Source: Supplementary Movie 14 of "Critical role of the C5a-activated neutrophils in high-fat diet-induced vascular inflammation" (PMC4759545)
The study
The authors use intravital microscopy to film leukocytes in the femoral artery of living, anaesthetised, ventilated mice, and test how diet and the complement component C5a affect leukocyte behaviour at the vessel wall.

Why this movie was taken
It is the vehicle control for a companion movie of a mouse given recombinant mouse C5a (2 µg/kg, intravenous). Here a wild-type C57BL/6 male on normal chow received PBS instead; observation was about 90 min after injection. Rhodamine 6G, a fluorescent dye commonly used to label circulating leukocytes, was injected into the right femoral vein, and the left femoral artery was viewed at the level of the epigastric branch with a fluorescence microscope (20× water immersion). Single greyscale panel, no printed clock or scale bar. The methods give 1 min recordings at 5 frames per second, but this file has 60 frames, so the frame interval is uncertain.

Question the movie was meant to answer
In a chow-fed mouse given vehicle only, do leukocytes roll along or adhere to the surface of the femoral artery, and how many?

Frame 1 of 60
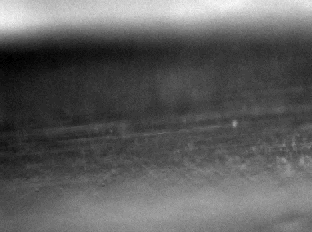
The femoral artery of a living mouse carries fast, pulsatile blood past an endothelial lining backed by smooth muscle and elastic layers. Rhodamine 6G gathers in mitochondria, so circulating leukocytes take it up while red cells, which have none, stay dark. In other vessels, selectins such as P-selectin catch leukocytes and let them roll, and activated integrins then bind ICAM-1 or VCAM-1 and stop them. High arterial shear and a quiescent endothelium normally make both steps rare. C5a can activate leukocytes and endothelium, so this mouse, on chow and about 90 min after PBS, shows how much contact occurs without that added stimulus.

At the start the arterial surface looks almost bare: one compact, bright body, probably a labelled leukocyte, stands out against the vessel. A cell carried freely in the stream would probably smear into a streak, so its roundness suggests slow movement or attachment, but one frame cannot separate rolling from firm adhesion, or exclude a fixed labelled cell in the wall. The faint lines along the vessel axis could be wall fibres or the tracks of fast cells; persistence would favour fibres. The mottled patches to one side are probably dye-loaded wall or perivascular tissue, and I would not count them as leukocytes.

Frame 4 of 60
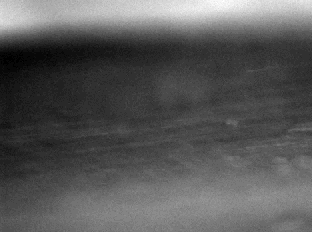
The bright body, probably a leukocyte, holds its place against the arterial wall while blood flows past. It stays within about its own width through all four frames, which weakens steady rolling and favours firm adhesion, probably through integrins. A labelled cell lodged within the wall would look the same. In the latest frame it smears into a short double shape just as the mottled wall texture nearby also blurs. That shared blur suggests that the wall moved, probably with the arterial pulse or a breath, rather than that the cell crawled or let go.

The axial lines change from frame to frame: the long line beside the cell fades at once, and new short streaks appear elsewhere. This weakens my fixed-fibre reading and makes fast, free-flowing leukocytes likelier for some of them, especially the isolated streak deeper in the dark part of the vessel. Those over the mottled patches may just be wall texture smeared by motion. No further cell has visibly stopped.

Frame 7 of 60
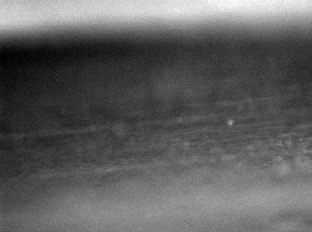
The single bright cell keeps its hold while other leukocytes probably rush past it without being caught. It has become compact again within about its own width of the same spot, and the mottled wall texture has sharpened with it, which supports reading the earlier double shape as wall motion. Staying put under arterial flow further favours firm adhesion over rolling, although a cell lodged in the wall still fits.

Thin axial streaks, many cell diameters long, appear at different levels of the vessel and mostly change from one frame to the next. Fast leukocytes smeared during the exposure explain this better than fixed fibres, though some weaker lines that recur near the mottled zone may be wall structure. None resolves into a slow, round cell, so I see no clear capture or rolling. A fainter, blurred round patch farther along the vessel keeps its place in the wall; it was already there, and could be an out-of-focus cell or wall tissue, so I leave it uncounted.

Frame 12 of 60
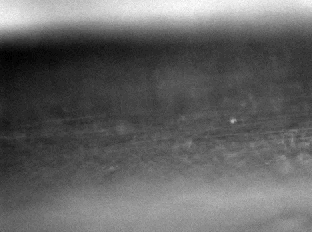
The one bright cell stays attached while free leukocytes probably keep passing it. It shifts by about half its width to one width along the vessel, but the blurred round patch and the mottled wall texture move a similar way. The wall is therefore probably carrying the cell with the pulse or a breath, which leaves firm adhesion, or a cell lodged in the wall, ahead of rolling.

At frame 9 a thin streak runs just beside the cell and is gone one frame later. The cell itself stays compact, so wall motion cannot easily explain the streak; a fast leukocyte passing without capture fits better. The paired lines near the mottled zone at frames 11 and 12 are less certain, because wall fibres there could give the same look. A small faint spot on the lower flank of the vessel reappears at one place in several frames, so it is probably fixed wall structure and I leave it uncounted. No new cell arrests or rolls.

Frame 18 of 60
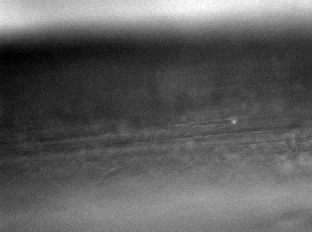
The one bright cell keeps its hold through frame 18, and the artery gains no second one. It moves by no more than about its own width, back and forth, and the blurred patch and mottled wall move much the same way, so the pulsing wall is probably carrying it. A rolling cell would have gained ground downstream; firm adhesion, or a cell inside the wall, remains the better reading.

The blood beside it is probably still moving fast. Long streaks appear above the cell at frames 13 and 15, fade within a frame, and at frame 18 several span much of the vessel while the cell stays compact. I was too quick to call them leukocytes: many are thinner than the attached cell, and platelets, which have mitochondria, also take up rhodamine 6G. The line near the mottled zone, seen at frame 12 and again at 17 and 18, could be a wall fibre moving in and out of focus or cells following one path. None slows into a round body, so no capture is visible.

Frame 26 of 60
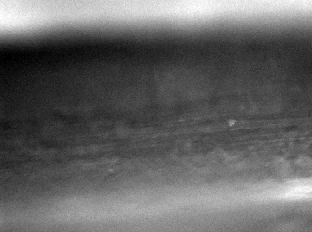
The attached cell, probably a leukocyte, keeps its hold through frame 26 while passing bodies show for the first time which way the blood probably flows. A bright streak enters beside the mottled zone at frame 19, and at frame 20 a longer one begins where it stopped and runs on for about twenty cell widths. Two more pairs join end to beginning in the same way, just short of the blurred patch at frames 23 and 24, and level with the attached cell at frames 24 and 25. Blood-borne cells or platelets travelling from the attached cell's end of the vessel toward the blurred patch explain all three. Such close joins also suggest that the frames follow one another almost without a gap, about 0.2 s each if the recording ran at 5 frames per second.

The attached cell shifts back and forth by less than its own width with no net gain along the vessel, so firm adhesion, or residence in the wall, still fits better than rolling. At frame 26 it smears again as the mottled tissue does, which points to wall motion. The short cross-wise marks that sharpen in the mottled zone at frame 25 could be circumferential smooth muscle.

A broad glow enters beside the vessel at frame 26. It is far larger than a cell and out of focus, perhaps perivascular tissue or a neighbouring vessel moving, so I do not count it.

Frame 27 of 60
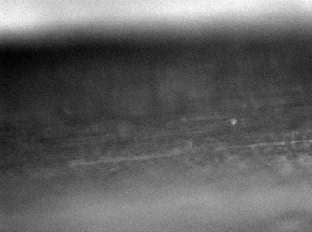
The attached cell, probably a leukocyte, withstands the flow while other blood-borne cells pass without stopping. It is compact again and shifts by less than its own width as the mottled tissue sharpens, so wall motion still explains its smear at frame 26.

A new, broad axial streak appears farther along the lower flank of the vessel, roughly twenty attached-cell widths long. Its thickness approaches that of the cell, making a fast leukocyte likelier here than for the thinner streaks, although defocus could widen a platelet's track. Such travel within one exposure would be far too fast for rolling. The thin, bright line near the mottled zone is less certain: a fainter line lay there at frame 26, and the cross-wise marks sharpen with it, so a wall fibre coming into focus remains possible. A faint line reaching the attached cell does not establish contact or capture.

The broad glow disappears within one frame, so it was a transient feature, possibly tissue displaced by a pulse or breath.

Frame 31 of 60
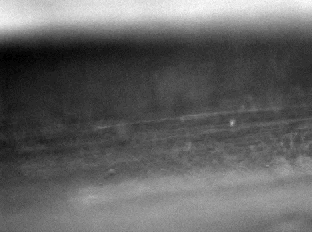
The artery keeps its one attached cell while traffic sweeps past in the direction already inferred. The broad streak at frame 27 ends almost exactly where a similar streak begins at frame 28. This fits one leukocyte travelling from the attached cell's end of the vessel toward the blurred patch and beyond, at roughly twenty cell widths per frame, far too fast for rolling. Two different cells remain possible.

The attached cell shows no net downstream gain, even when a bright streak passes close beside it at frame 28. It smears briefly, then is compact again by frame 29, so firm adhesion or residence in the wall still fits best. The small lower-flank spot sharpens but stays put; it could be a dim attached cell, though wall structure remains likely.

At frame 31 a broad, blunt-ended glow runs along the vessel flank. Its axial shape makes me revise frame 26's glow too: out-of-focus blood-borne cells, perhaps in a neighbouring vessel, now seem as plausible as displaced tissue.

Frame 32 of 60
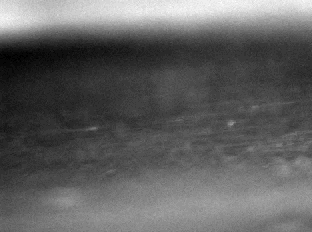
A free blood-borne cell or platelet probably runs past the attached one without being caught, and again shows the flow direction. The long axial streak at frame 31 ends beyond the blurred patch, within about a cell width of where a new one begins at frame 32. One body travelling away from the attached cell explains both, in the direction already inferred, though two bodies remain possible.

The new streak is brightest where it begins and fades downstream. The body may have lingered there briefly as the flow slowed between heartbeats, then sped up, but leaving focus would look similar; one frame cannot show that it touched the wall.

The attached cell gains no ground; it smears slightly, as does the small lower-flank spot, so wall motion remains the simplest cause. The soft glow along the flank appears several cell widths farther downstream. This weakly favours out-of-focus blood-borne material over tissue moving with the wall.

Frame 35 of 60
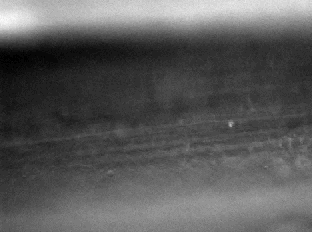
The arterial endothelium still captures no new cell, while blood-borne cells or platelets probably stream past the attached one faster than at frame 32. Short streaks there give way to much longer ones, and by frame 35 a thin line spans nearly the whole visible vessel. A higher flow speed at another phase of the heartbeat could explain this, although several bodies in file, or a wall fibre in focus, could look similar. The fibre reading gains some weight because the line beside the cell follows almost the same path at frames 34 and 35, as cross-wise wall marks sharpen. The brighter streak above the cell at frame 33 is gone one frame later, so passing traffic fits that one better.

The attached cell makes no net downstream progress, which still favours firm adhesion or residence in the wall over rolling. It briefly looks two-lobed at frame 34, perhaps from unevenly spread mitochondria or slight wall motion, too fine to identify the cell type. The soft flank glow vanishes by frame 33, confirming only that it was transient.

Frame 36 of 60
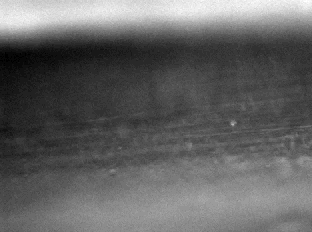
The attached cell, probably a leukocyte, stays bound and is carried by the arterial wall. It shifts by about half its width toward the side that flow probably comes from, and the small lower-flank spot moves by nearly the same amount in the same direction. Rolling would carry a cell the other way, so a pulsing or breathing wall that moves both is the better explanation. This ties the cell to the wall, but cannot say whether it sits on the endothelium or inside.

The line that spanned the vessel at frame 35 is gone, although the cell and nearby cross-wise wall marks remain recognisable. I therefore take back some of the weight I gave to a wall fibre there; fast blood-borne cells or platelets now fit better. A shorter streak appears beyond the blurred patch, deeper in the dark part of the vessel, probably more such traffic. The line by the mottled zone recurs, so it could still be a fibre. No new cell is captured.

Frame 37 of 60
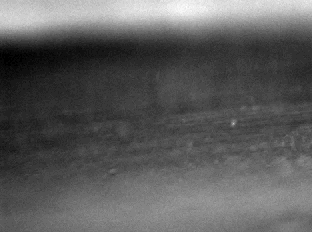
The artery enters a quiet moment: the attached cell, probably a leukocyte, keeps its place while visible traffic in the blood thins out. The streak beyond the blurred patch at frame 36 is gone by frame 37, as expected of a fast blood-borne cell or platelet leaving view. The line beside the mottled zone fades too, although the cross-wise wall marks there stay sharp or sharpen. That weakens my suggestion of a fixed fibre and favours passing cells or platelets, though a fibre at a slightly different depth could still slip out of focus.

The attached cell and the small lower-flank spot barely move between these frames, so the wall is probably nearly still. Small pale grains show more clearly along the vessel above the cell; they are probably wall texture no longer crossed by streaks, and their sudden, scattered appearance does not show capture. The count remains one probable adherent cell, with no visible rolling.

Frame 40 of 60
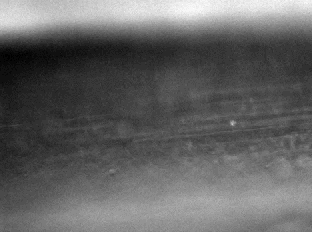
Labelled bodies, probably platelets or leukocytes, again stream past the one attached cell, and still none is caught. Frame 37's quiet moment ends at once: at frame 38 long streaks run beside the cell and toward the blurred patch, at frame 39 broken streaks lie nearer the mottled zone, and by frame 40 thin lines appear on both sides of the cell. These changing paths fit blood-borne traffic. The bright mottled-zone line at frame 39 appears while the cross-wise wall marks are softer than at frame 37, so passing bodies explain it better than a fibre coming into focus.

The attached cell shifts about half its width downstream at frame 38 and is back by frame 40; the lower-flank spot moves the same way, so the wall probably carries both. Mouse hearts typically beat several times a second, so at 5 frames per second each frame could span a beat. My link between streak length and heartbeat phase is therefore weak; quiet and busy frames may only reflect chance spacing of bodies.

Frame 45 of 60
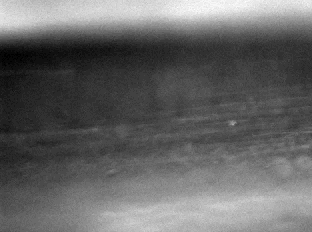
Fast blood-borne bodies, probably leukocytes or platelets, keep passing the attached cell uncaught. At frame 43 a long streak runs above the cell to beyond the blurred patch and is gone one frame later. At frame 44 another crosses the dark part of the vessel, well away from the attached cell, for about fifty cell widths. It ends almost exactly where a fainter streak begins at frame 45. One body travelling past the blurred patch and out of view explains both, in the direction already inferred, although two bodies remain possible. Its fading could mean that it left focus or sped up; either way it travels far too fast for rolling.

The attached cell, probably a leukocyte, shifts by about half its width at frames 41 and 44 and returns each time. The lower-flank spot moves with it, and both smear at frame 45, so the wall still probably carries them. A broad glow returns beside the vessel at frame 45, its source still uncertain. No new cell stops or rolls.

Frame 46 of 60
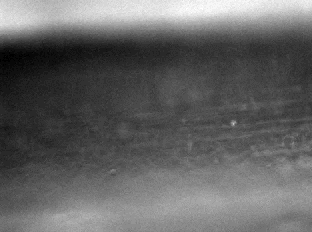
The attached cell, probably a leukocyte, keeps its hold as the arterial wall steadies. The cell and the small lower-flank spot were smeared at frame 45 and are compact again at frame 46. Both shift by well under a cell width, toward the side the blood probably comes from, and the cross-wise wall marks sharpen with them. That shared recovery again favours wall motion over rolling or crawling.

The streaks beyond the attached cell at frame 45, including the one near the blurred patch and the faint one deeper in the dark part of the vessel, are gone, as expected of fast blood-borne bodies. New axial lines near the attached cell are harder to assign: they appear as the wall comes into focus, so they could be fibres or passing platelets or leukocytes.

The flank glow dims beside the attached cell and is now brightest farther downstream, weakly supporting out-of-focus blood-borne material, though tissue motion remains possible. No new cell is caught.

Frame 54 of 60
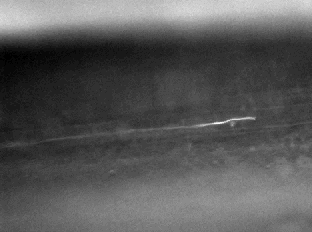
The arterial wall now briefly holds one or two blood-borne bodies, probably leukocytes, the first convincing sign of transient contact. At frame 48 a short streak comes to a bright end just upstream of the blurred patch. At frame 49 a bright double body lies beside the patch, its two lobes about three cell widths apart along the vessel; at frame 50 only one compact body is left. Allowing for wall motion, it sits almost exactly where the downstream lobe was. One cell could have stopped, hopped downstream and held again, or two could have stopped and the brighter, upstream one let go first. A body that keeps its place from one frame to the next is hard to explain by slow flow alone, so a short tether, probably through selectins, fits better. By frame 51 it is gone. The long streak that crosses its place also extends far upstream, so at least part of it must be another body. Release within a few frames means this is not firm arrest; related femoral-artery work counts a leukocyte as adherent only after 3 s without movement [PMC4732655].

Another body gives the strongest clue to flow direction: its streak enters upstream and ends at frame 53, and one begins at that spot at frame 54, running past the attached cell and out of view. The track is brightest near that join and just past the cell, then dims several-fold, so the body probably slowed there and sped up, or left focus. It bends beside the cell, perhaps deflected by a body protruding into the lumen, although wall motion during the exposure could also bend it. The attached cell does not let go.

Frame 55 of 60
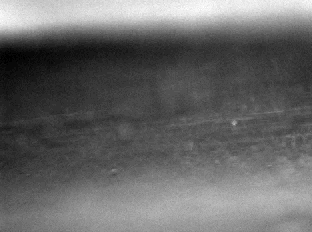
The bright body that ran past the attached cell at frame 54 has left the view without being caught, as expected of a fast leukocyte or platelet in free arterial flow. Its streak is gone at frame 55, and no new round body lies along its path, so this close pass left no visible arrest.

The attached cell, probably a leukocyte, keeps its hold and is compact again. It shifts by about half its width toward the side the blood comes from, the lower-flank spot moves much the same way, and the cross-wise wall marks sharpen, so the wall probably carries both. The cell was smeared at frame 54 by an amount similar to the step in the passing streak. Wall motion during that exposure therefore explains the bend better than the deflection I suggested, and the bend is poor evidence that the cell protrudes into the lumen.

Faint axial lines remain near the cell; wall fibres or weaker passing bodies both fit.

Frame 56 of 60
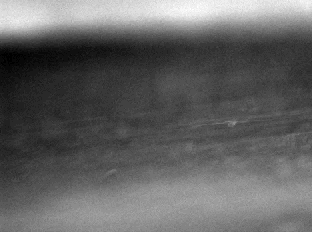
The arterial wall moves again and carries the attached cell, probably a leukocyte, while blood-borne bodies pass close beside it. The cell smears and shifts less than its own width downstream; the lower-flank spot draws out obliquely and shifts similarly, and the cross-wise wall marks blur. Shared motion explains this better than rolling.

The line beside the cell is more informative: it stays thin but steps up and down near the cell. A fixed fibre should smear with the wall, whereas a fast leukocyte or platelet could trace a narrow, wavy path as the vessel moved during the exposure. This favours passing bodies for that line over the fibres I left open at frame 55. The line by the mottled zone also sharpens while the wall marks blur, again favouring traffic.

The bright upstream streak of frame 55 is gone. It may be the same body now passing the cell, but the handover is unclear. I see no new arrest or rolling.

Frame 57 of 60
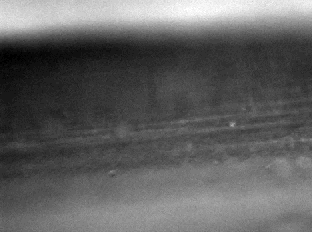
The arterial wall steadies, and the attached cell, probably a leukocyte, is still held in place as labelled traffic probably spreads over several paths. The cell and the lower-flank spot become compact together with almost no net shift, and the cross-wise wall marks sharpen, so the smear at frame 56 again fits wall motion.

The stepped line beside the cell gives way to straighter lines on both sides of it, some reaching past the blurred patch. Wall fibres coming into focus could contribute. The mottled-zone line, however, now lies about a cell width from its frame 56 path although the attached cell hardly moves, which favours different passing leukocytes or platelets over one fixed fibre.

The lower-flank spot shows a dark side beside its bright one clearly here, as it has more weakly since early in the record. That paired look is unlike the evenly bright attached cell and favours wall structure over a dim adherent cell. No new cell stops or rolls, leaving one probable adherent leukocyte.

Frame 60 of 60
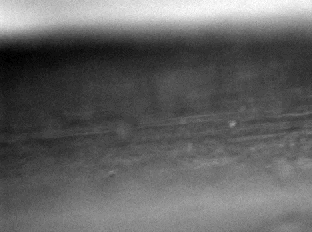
The artery ends the record with its one attached cell, probably a leukocyte, still held against flow and no second one caught. The cell and the lower-flank spot shift together by half a cell width or less, with no net downstream gain, so wall motion still explains the movement.

At frame 59 the cross-wise wall marks are among their sharpest, yet most axial lines are faint; at frame 60 lines brighten beside the cell as the marks soften. Fibres should sharpen with the wall, so passing leukocytes or platelets explain most of these lines better. A broad, pale streak on the lower flank near the mottled zone lies farther downstream at frame 60, perhaps an out-of-focus body in slower flow near the vessel edge.

For this PBS-treated mouse, I count one probable adherent leukocyte, one possible brief contact at frames 49 and 50, and no sustained rolling. Whether that cell sits on the endothelium or within the wall remains unresolved, and C5a's effect needs the companion movie.

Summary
The femoral artery carries fast, pulsatile blood past an endothelium that, when quiescent, normally offers leukocytes few adhesion molecules. Rhodamine 6G labels leukocytes, and also platelets, through their mitochondria. Passing streaks often end in one frame exactly where another begins in the next, so the frames probably follow without gaps. At the stated 5 frames per second the record then lasts about 12 s, rather than sampling the full minute.

One compact body, probably a leukocyte, is present at frame 1 and still in place at frame 60. It moves back and forth by about its own width in step with the wall texture, and relative to that texture it gains less than a quarter of its width. The motion repeats about every three frames, roughly 0.6 s at 5 frames per second, which would suit ventilation, although an undersampled heartbeat could look the same. Meanwhile, axial streaks appear and vanish, probably leukocytes or platelets passing uncaught; some fainter lines could be wall fibres. Streaks that join across frames 19–20, 23–24, 24–25, 27–28, 31–32, 44–45 and 53–54 all run from the attached cell's end toward the blurred patch, far too fast for rolling. At frames 48–50 one or two bodies arrive and pause beside the blurred patch, and are gone by frame 51. No lasting arrest begins during the movie.

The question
The movie answers this partly. I count one probable adherent leukocyte throughout (frames 1, 26, 36, 46 and 60), no sustained rolling, and one brief tether or pause at frames 49–50. Related femoral-artery work counts a leukocyte as adherent after 3 s without movement [PMC4732655]; at 5 frames per second the attached body would pass that test and the brief pause would not. In the C5a companion, by contrast, about three compact bodies are typically visible at a time, and some creep along the wall from frame to frame, so contact here looks rare. The count is uncertain. The attached body is narrower than about nine in ten of the compact bodies in the C5a movie, though focus and motion blur differ, so it could be a small leukocyte, a platelet or something labelled inside the wall. One field in one mouse per treatment cannot establish the normal level or the size of C5a's effect.

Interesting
First, at frame 49 the pausing body has two lobes about three cell widths apart, and at frame 50 a single body sits at the downstream lobe. Either one cell hopped between two selectin tethers, or two cells stopped and one let go first; neither reached lasting, integrin-mediated arrest. My confidence in transient contact is moderate, but low in choosing between these. Faster imaging with P-selectin blockade would test it.

Second, the lower-flank spot moves with the wall and carries a dark side beside its bright one from early in the record. A similar fixed, bright-and-dark body lies in a one-week chow control, which favours wall or perivascular structure over a dim adherent cell. My confidence is moderate. Leukocyte and endothelial antibodies with optical sectioning would identify and place both it and the bright body.

Third, many passing streaks are thinner than the attached cell, so some may be platelets, which in other settings can help leukocytes adhere. My confidence is moderate to high that the joined streaks are blood-borne, but low on their identity. Separate CD45 and platelet GPIbβ labels would distinguish them; platelet depletion would test any role in capture.

